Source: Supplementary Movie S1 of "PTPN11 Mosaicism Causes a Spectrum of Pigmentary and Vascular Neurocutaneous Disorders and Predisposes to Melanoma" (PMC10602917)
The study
The authors study people born with pigmented and/or vascular birthmarks, sequence affected skin, and test missense variants of PTPN11, which encodes the phosphatase SHP2, in cultured cells.

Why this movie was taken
It is a vascular tube formation assay in a disease-relevant cell type. Human umbilical vein endothelial cells (HUVEC) were transiently transfected, left 48 h, then seeded at 50,000 cells per well on growth factor-reduced Geltrex in 24-well plates. Imaging is label-free phase contrast (IncuCyte, x4 objective), so there are no fluorescent markers. Six panels play together. Top row, left to right: untransfected control, mock transfection, wild-type PTPN11. Bottom row: variants V428L, A461T, T468M. The labels are absent in the first frame and visible in the last. The methods give one image per 60 min for 48 h, whereas the main text mentions 24 h of time-lapse; the movie's exact span is unsure. No clock or scale bar is visible in the first and last frames.

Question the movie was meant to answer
How do the cells arrange themselves on the matrix over time in each of the six conditions, and do the conditions differ?

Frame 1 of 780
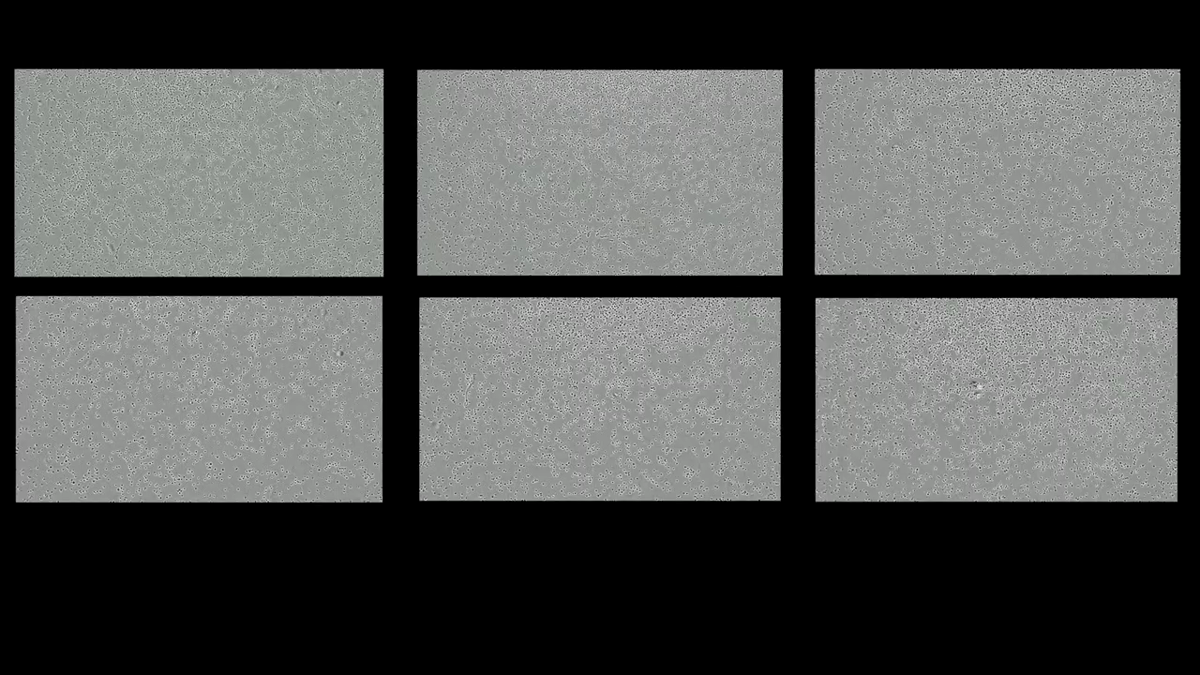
Endothelial cells, which line blood vessels, have just been seeded on a thin basement membrane gel rich in laminin and collagen IV. On such gels, HUVEC normally grip the matrix through integrins, pull on it, elongate toward neighbours along the tension and soluble cues, and join through VE-cadherin contacts into cords enclosing cell-free meshes. This happens within hours and mostly by migration and traction rather than division; the cords usually regress later. SHP2, encoded by PTPN11, relays growth factor receptor signals to RAS-MAPK and also influences adhesion and junction signalling, so a variant could alter how the network assembles or how long it lasts.

At this moment no network exists in any of the six conditions. The cells lie scattered singly or in small clumps, and most are still compact and rounded, with the bright phase halo of cells that have barely spread. The untransfected cells look slightly ahead: they are spread evenly over the gel, and some already line up in short chains. V428L cells are rounder and only about half as numerous as in the other fields, whereas wild-type, A461T and T468M cells are about twice as dense toward the upper edge as toward the lower. Uneven seeding, transfection stress or a later start could explain this as easily as SHP2 activity. Because cords need neighbours within reach, these starting densities must temper any later comparison.

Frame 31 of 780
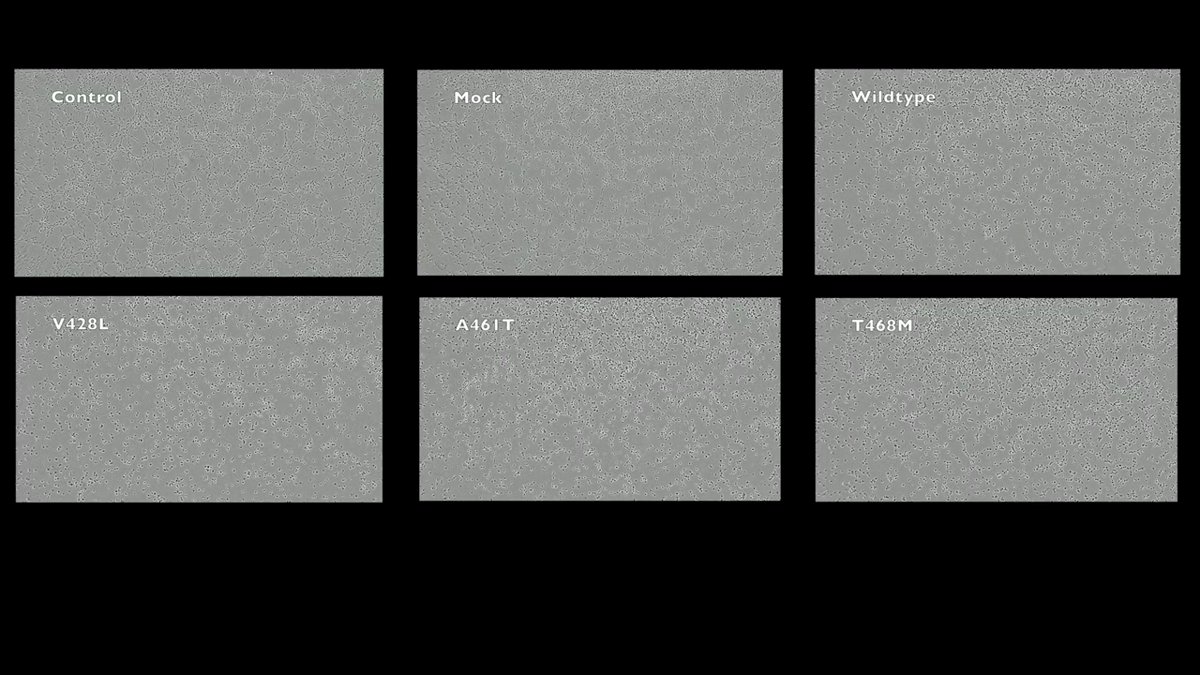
The untransfected endothelial cells have started to build a network. Many have elongated and joined end to end into thin chains that now outline small cell-free patches where there was a loose scatter before. The cells hold still and then change in a single jump, so this is one imaging step, probably about an hour. That is too fast for division and fits integrin grip, actomyosin pulling on the gel and protrusion toward neighbours. Their halos have also dimmed, as expected when cells flatten, though the background changed too.

Mock cells follow closely, with flatter cells and short chains below their crowded upper edge. The cells given PTPN11 lag behind both. V428L cells have shifted position but remain mostly round, single or in small clumps, with few bridges. A461T cells also still sit in bright clumps, while wild-type and T468M cells show no clear meshes. Because V428L began sparser and rounder, its lag cannot yet be assigned to altered SHP2; fewer neighbours within reach or transfection stress would look the same.

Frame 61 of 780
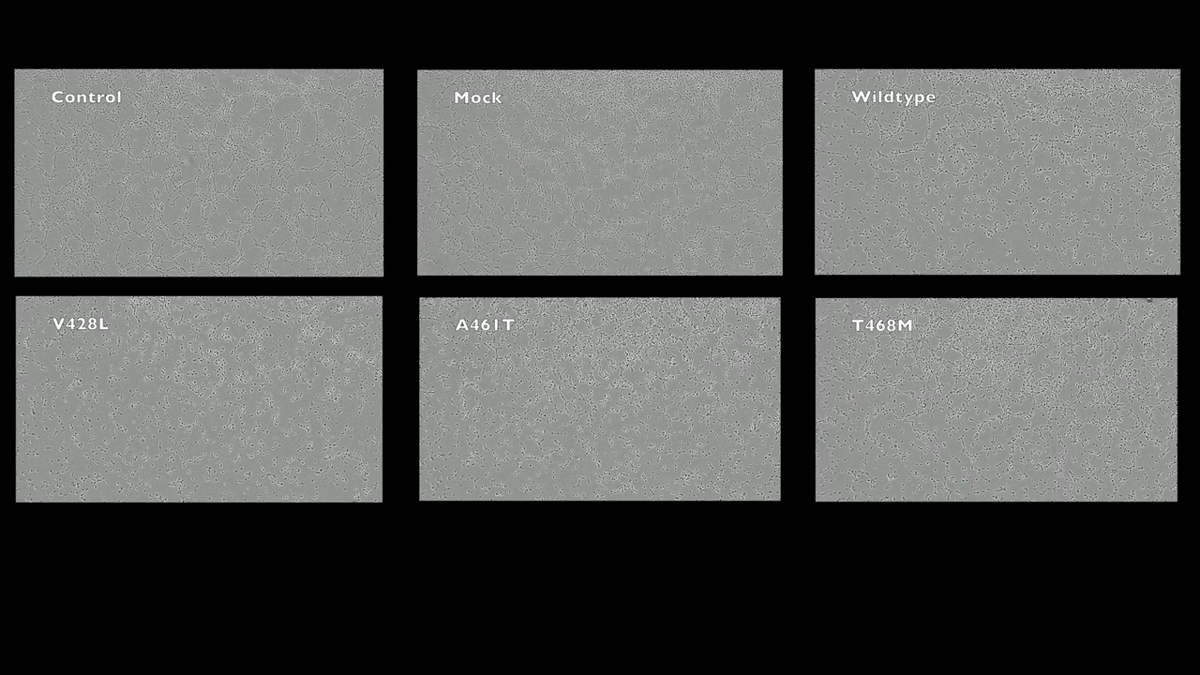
The endothelial cells are now sorting into cords, and how far they have got differs between conditions. Untransfected and mock cells have stretched into thin chains that close around cell-free meshes. The same cells are being drawn into lines as the spaces between them clear, which suggests migration and traction on the gel rather than proliferation. Each taut bridge probably guides neighbours along the strained matrix, so meshes sharpen quickly once cells touch.

Wild-type and T468M cells are joining into short, thicker strings with gaps opening between them, mainly where they are crowded. A461T cells follow: small clearings appear in their crowded region, while the sparser part stays mostly scattered, showing how much local density matters. V428L cells remain mostly rounded in isolated clumps. Since wild-type also trails mock, some delay may come from DNA delivery or SHP2 overexpression itself, not from a mutation.

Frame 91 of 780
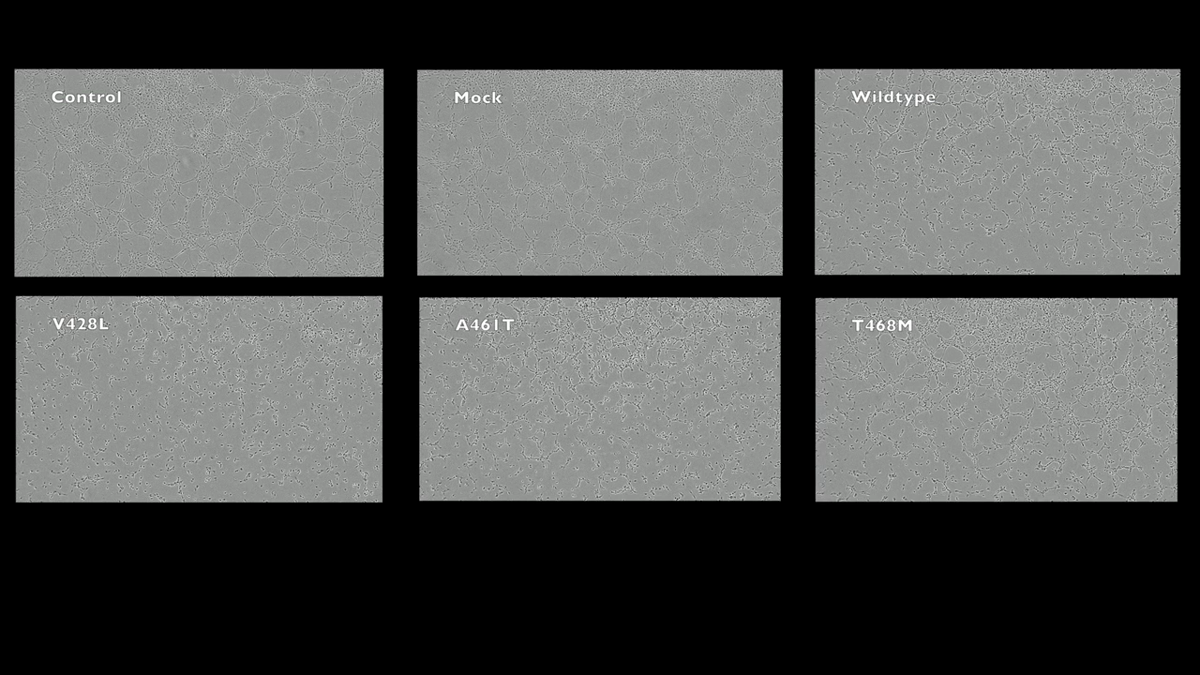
The untransfected cells have moved from joining up to tightening their network. The same meshes persist but are rounder and emptier, their cords are drawn into thin taut lines, and cells gather at the junctions. Sustained actomyosin tension passed along cell contacts would do this, emptying the spaces by pulling cells in rather than by losing them. Mock cells follow the same course.

V428L cells have now begun to respond. Many have lost their round outline, extended protrusions and linked into short strings, with a few partial rings where cells are crowded; elsewhere they stay separate. So they can spread and attach, and their program looks delayed rather than blocked so far. Low density could account for much of the delay: in the sparse lower halves of wild-type and A461T, where cells started about as thinly spread as in the upper half of V428L, many single rounded cells and short unjoined strings remain too.

T468M cells now enclose many meshes. Wild-type and A461T cells do so mainly in their crowded regions, so density shapes the pattern, and mutation does not simply predict pace.

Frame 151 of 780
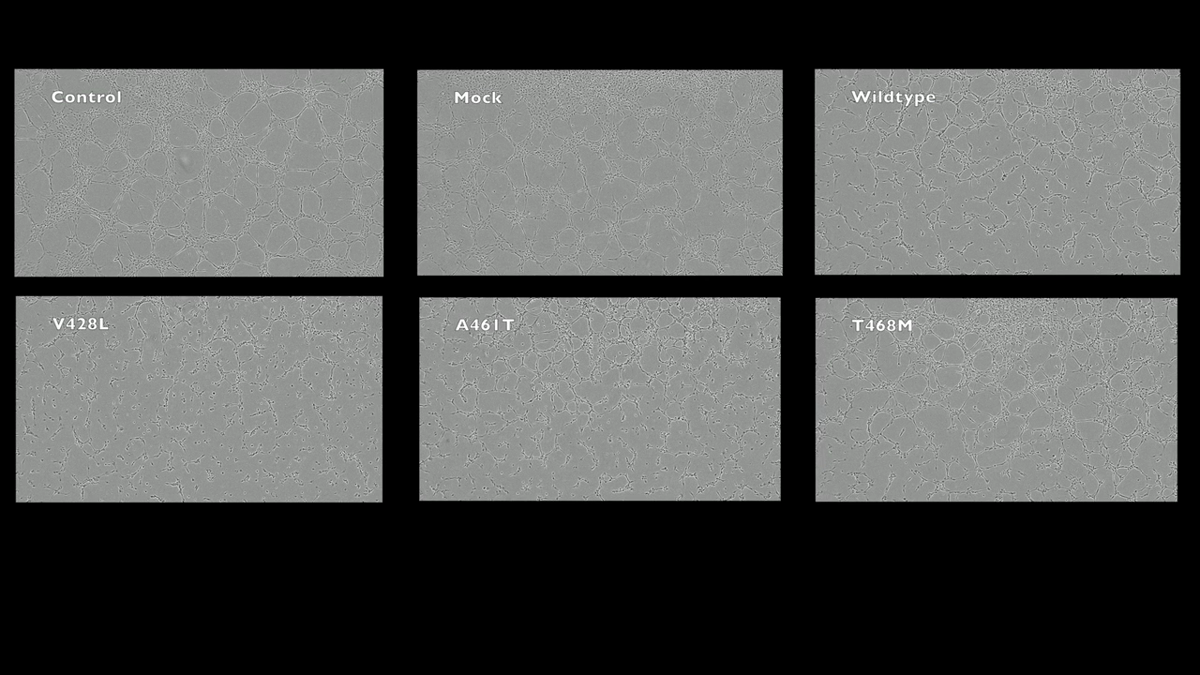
The A461T endothelial cells have caught up where they are crowded. There, loose clumps have resolved into continuous cords around many small, cleared meshes, and cells in the sparser part, scattered before, now form branching strings with many loose ends. Over about two imaging steps, this again fits traction and migration. Their small meshes may reflect high local density or a younger network, so A461T at least does not prevent assembly.

Control and mock cells are remodelling instead. Control meshes are fewer and wider, suggesting that weaker cords give way or merge under tension, while mock cells hold much the same layout, with straight cords radiating from clustered junctions. T468M meshes have also opened.

Many V428L cells have now elongated, but most form short, unjoined segments, and single rounded cells are still common, especially in the sparser lower half. Spreading and linking therefore both run late, and too few neighbours, weak contacts or poor guidance could each contribute. Wild-type cells also leave many open-ended branches outside their crowded region, so this shortfall is not unique to V428L.

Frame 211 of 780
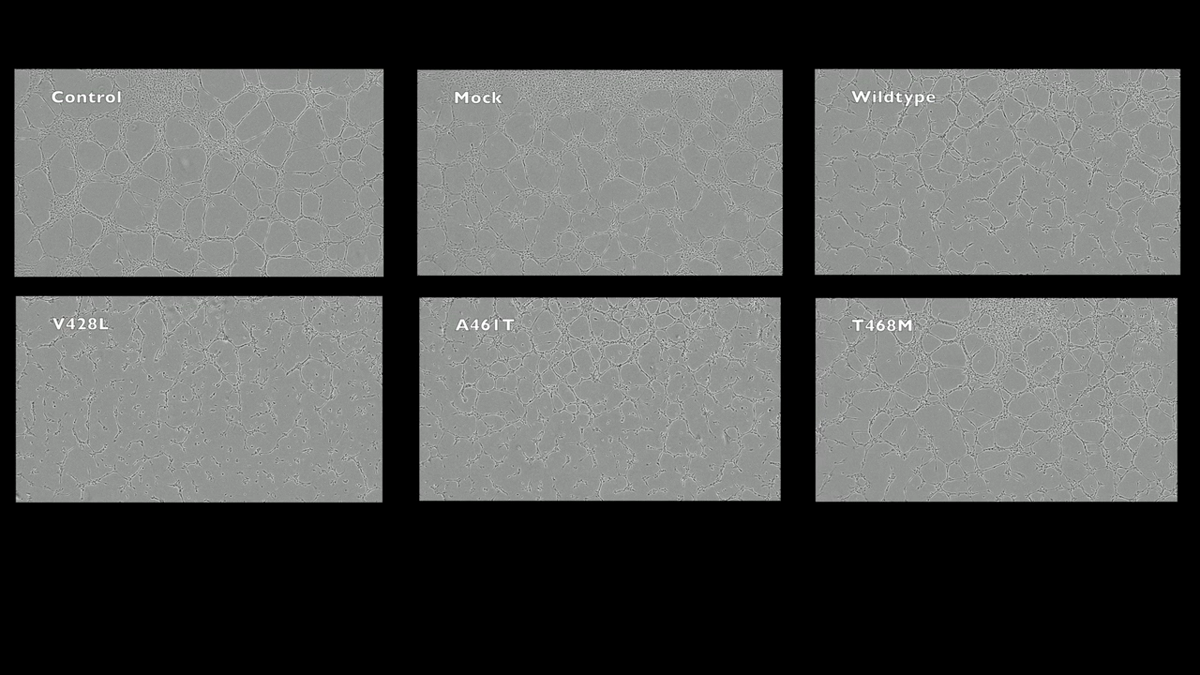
The T468M endothelial cells have moved from assembling to consolidating. Over two imaging steps their loose, several-cell-wide bridges tighten into smoother cords, and many meshes widen and empty as cells collect at the junctions. This fits actomyosin tension passed through cell contacts, with neighbouring cords probably merging. Fine straight lines across some spaces may be stretched processes or strained gel. One crowded patch still has not opened, perhaps because pulls there balance in all directions.

Control cells go furthest the same way, with thicker cords around wide meshes, while mock cells change less. A461T meshes also enlarge where cells are dense, so their small size earlier probably reflected a younger network.

Wild-type cells in the sparse region keep their open ends; some branches even shorten, as if cells contract on themselves when no partner anchors them. V428L cells gain a few longer strings but remain mostly disconnected, so their linking deficit persists, though low density could still contribute.

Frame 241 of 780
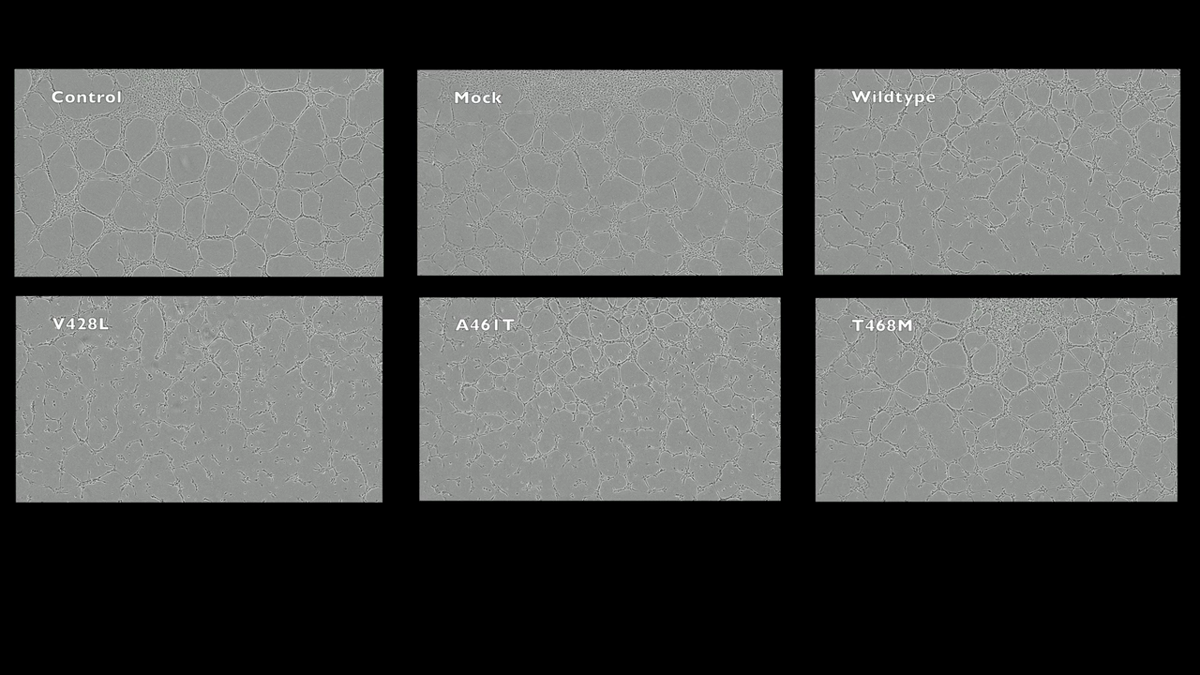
The T468M endothelial cells keep consolidating, now at the expense of their crowded patch. At its lower edge, cells that formed a loose sheet between meshes are drawn into distinct cords, while the core stays packed. Tension from the surrounding network probably peels off edge cells, because they are pulled mainly outward, which fits my earlier guess that pulls balance inside. Nearby meshes become rounder and emptier, and some fine lines across them fade, as if weak bridges slip or retract.

Control cells keep the same broad layout, but several narrow spaces merge into wider ones. Mock meshes also look cleaner and rounder.

V428L cells now make longer, branched strings, mostly in their upper half, so linking is slow rather than absent; closed meshes remain rare. Wild-type cells away from their crowded region still mostly end in open branches, though a fine thread now runs from one hanging branch toward the junction above it. Connected networks are therefore being refined while isolated strings still search for partners, and whether density or SHP2 limits those contacts is open.

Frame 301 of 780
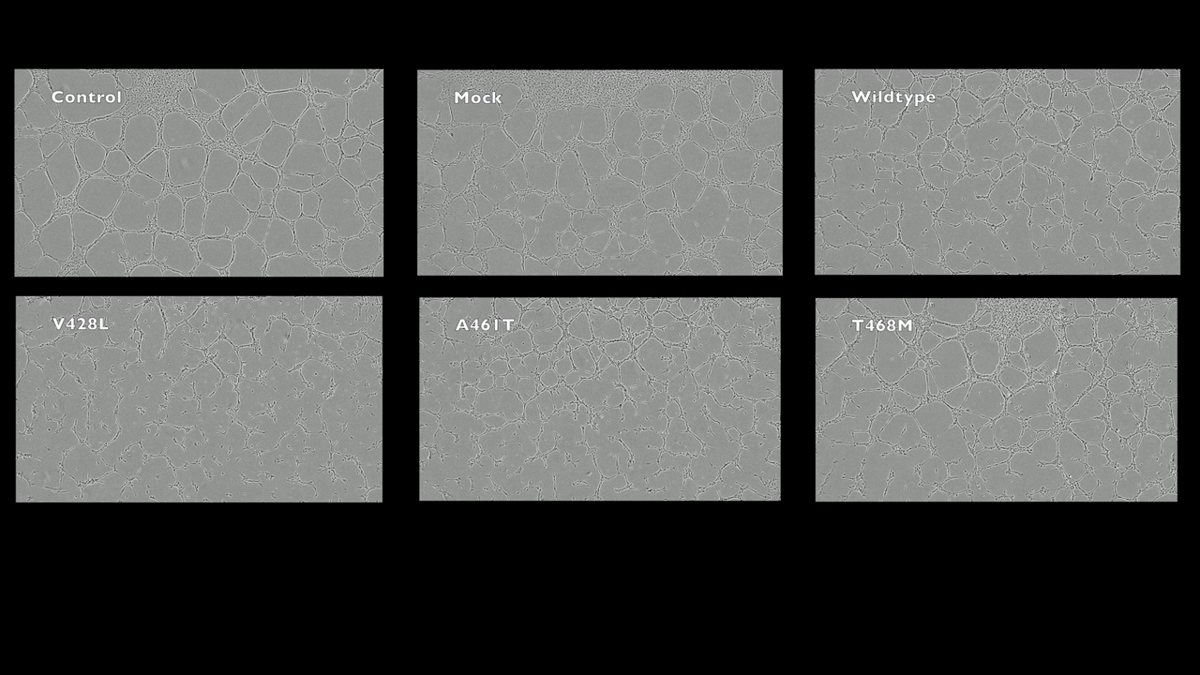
The endothelial networks are now settling toward maintenance where they are already connected, with weaker links giving way. T468M cells show this best: the main cords and junctions persist, while a strand that split the large mesh beside the crowded patch is lost, and small spaces below the central cord merge into wider ones as the strands dividing them thin or are drawn aside. Several fine lines still cross meshes, so not every thin link slips. The patch stays packed at its core but continues to shrink, by roughly a fifth over these two imaging steps, as edge cells are drawn into the bordering cords. Control and mock patches lose ground too.

Control meshes become cleaner and rounder on nearly the same layout. A461T cells continue to clear spaces, including a few in their sparser part.

Wild-type cells make a new connection in their sparse region: the hanging branch below a central junction is now tied to it by a taut cord, so late contact can still be productive. Other open branches keep nearly the same shapes. V428L cells remain mostly unjoined, with little new closure, though density is still a confounder. No network is visibly regressing yet.

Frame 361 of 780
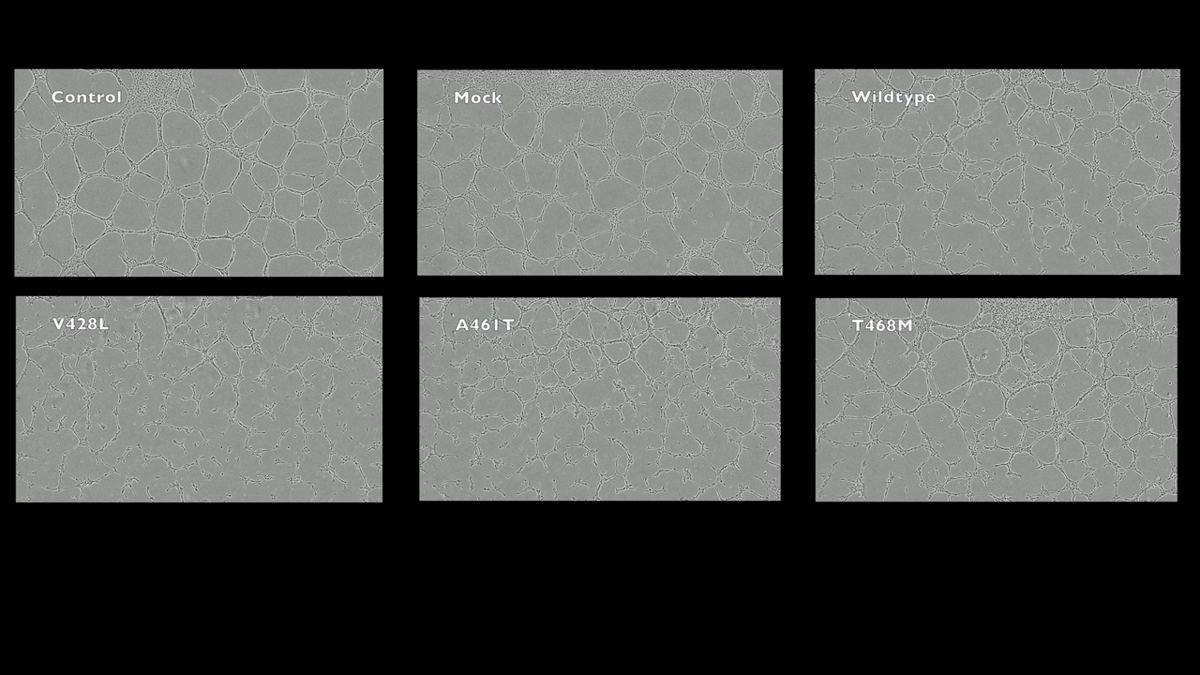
The T468M endothelial network is mostly maintaining itself, with local adjustments rather than new assembly. Over about two imaging steps the main cords and junctions stay recognisable, while strands dividing some smaller spaces thin or shift. The crowded patch keeps remodelling: its left and lower edges become smoother as the adjoining meshes enlarge, so cells are probably still being drawn into the bordering cords or packed back against the core. Small round bodies now sit in several emptied meshes. They could be shed or dying cells, or loose debris, and with the cords intact they are not evidence of regression.

Control and mock layouts change little, showing that these networks can hold tension without obvious collapse. Wild-type cells keep short, open branches in their sparse region. A461T keeps its crowded-region meshes.

V428L cells are now making progress. In the upper half their strings link into a branching network with a few closed meshes, and near the lower edge a thin bridge joins two long strings and nearly completes a wide ring. Many separate segments remain elsewhere, so connection lags well behind elongation but has not stalled.

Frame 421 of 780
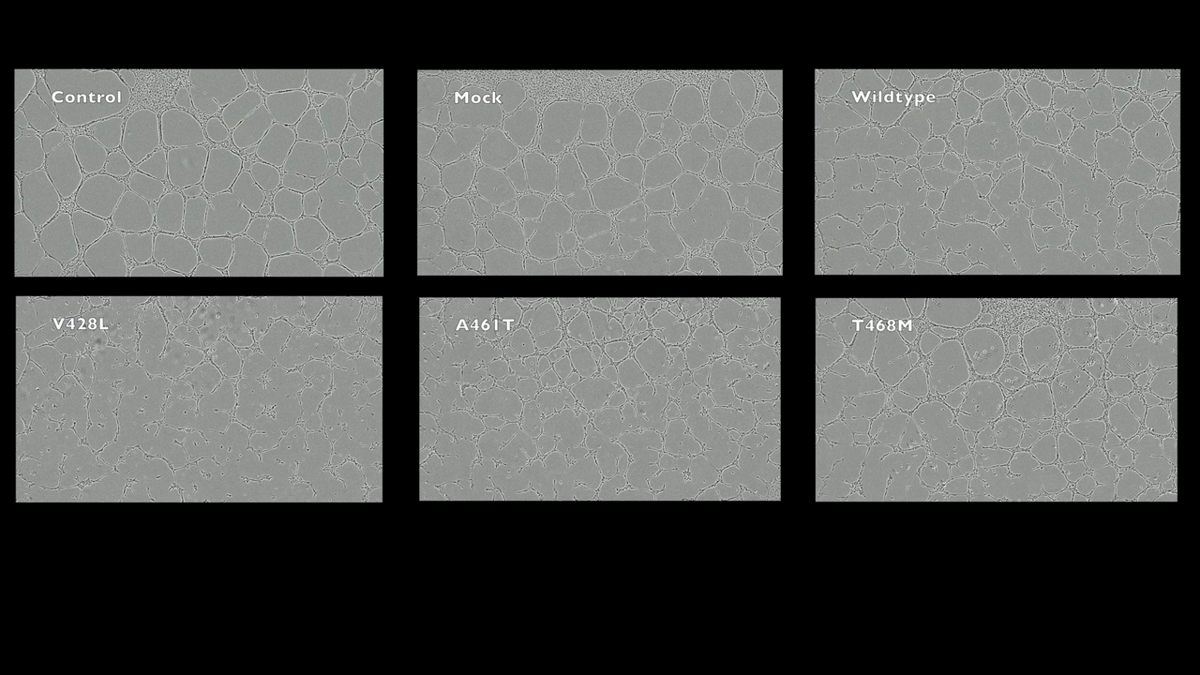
The A461T endothelial cells are trimming their crowded network while still building in the sparse part. Over about two imaging steps, the main cords and junctions of the crowded region stay recognisable, and some dividing strands thin or shift as neighbouring spaces round out. Continued tension would do this, keeping cords anchored at both ends and drawing weaker bridges into stronger neighbours. In the sparser part, thin strands now reach between branches that had free ends, and several wide meshes close or nearly close. Cells there probably needed longer because partners lay farther apart.

Mock cells simplify near their lower edge, and control cells change little. T468M cells keep their framework, with more small bodies in the meshes, possibly shed cells or debris. Wild-type open branches mostly persist.

V428L cells also gain connections. A long arc in the upper half, broken before, now runs unbroken into the central cords, and the lower ring's thin bridge has thickened. A few isolated clusters instead look more compact, as cells without partners probably contract on themselves. Late linking thus continues where neighbours are close enough, and the rest stay stranded.

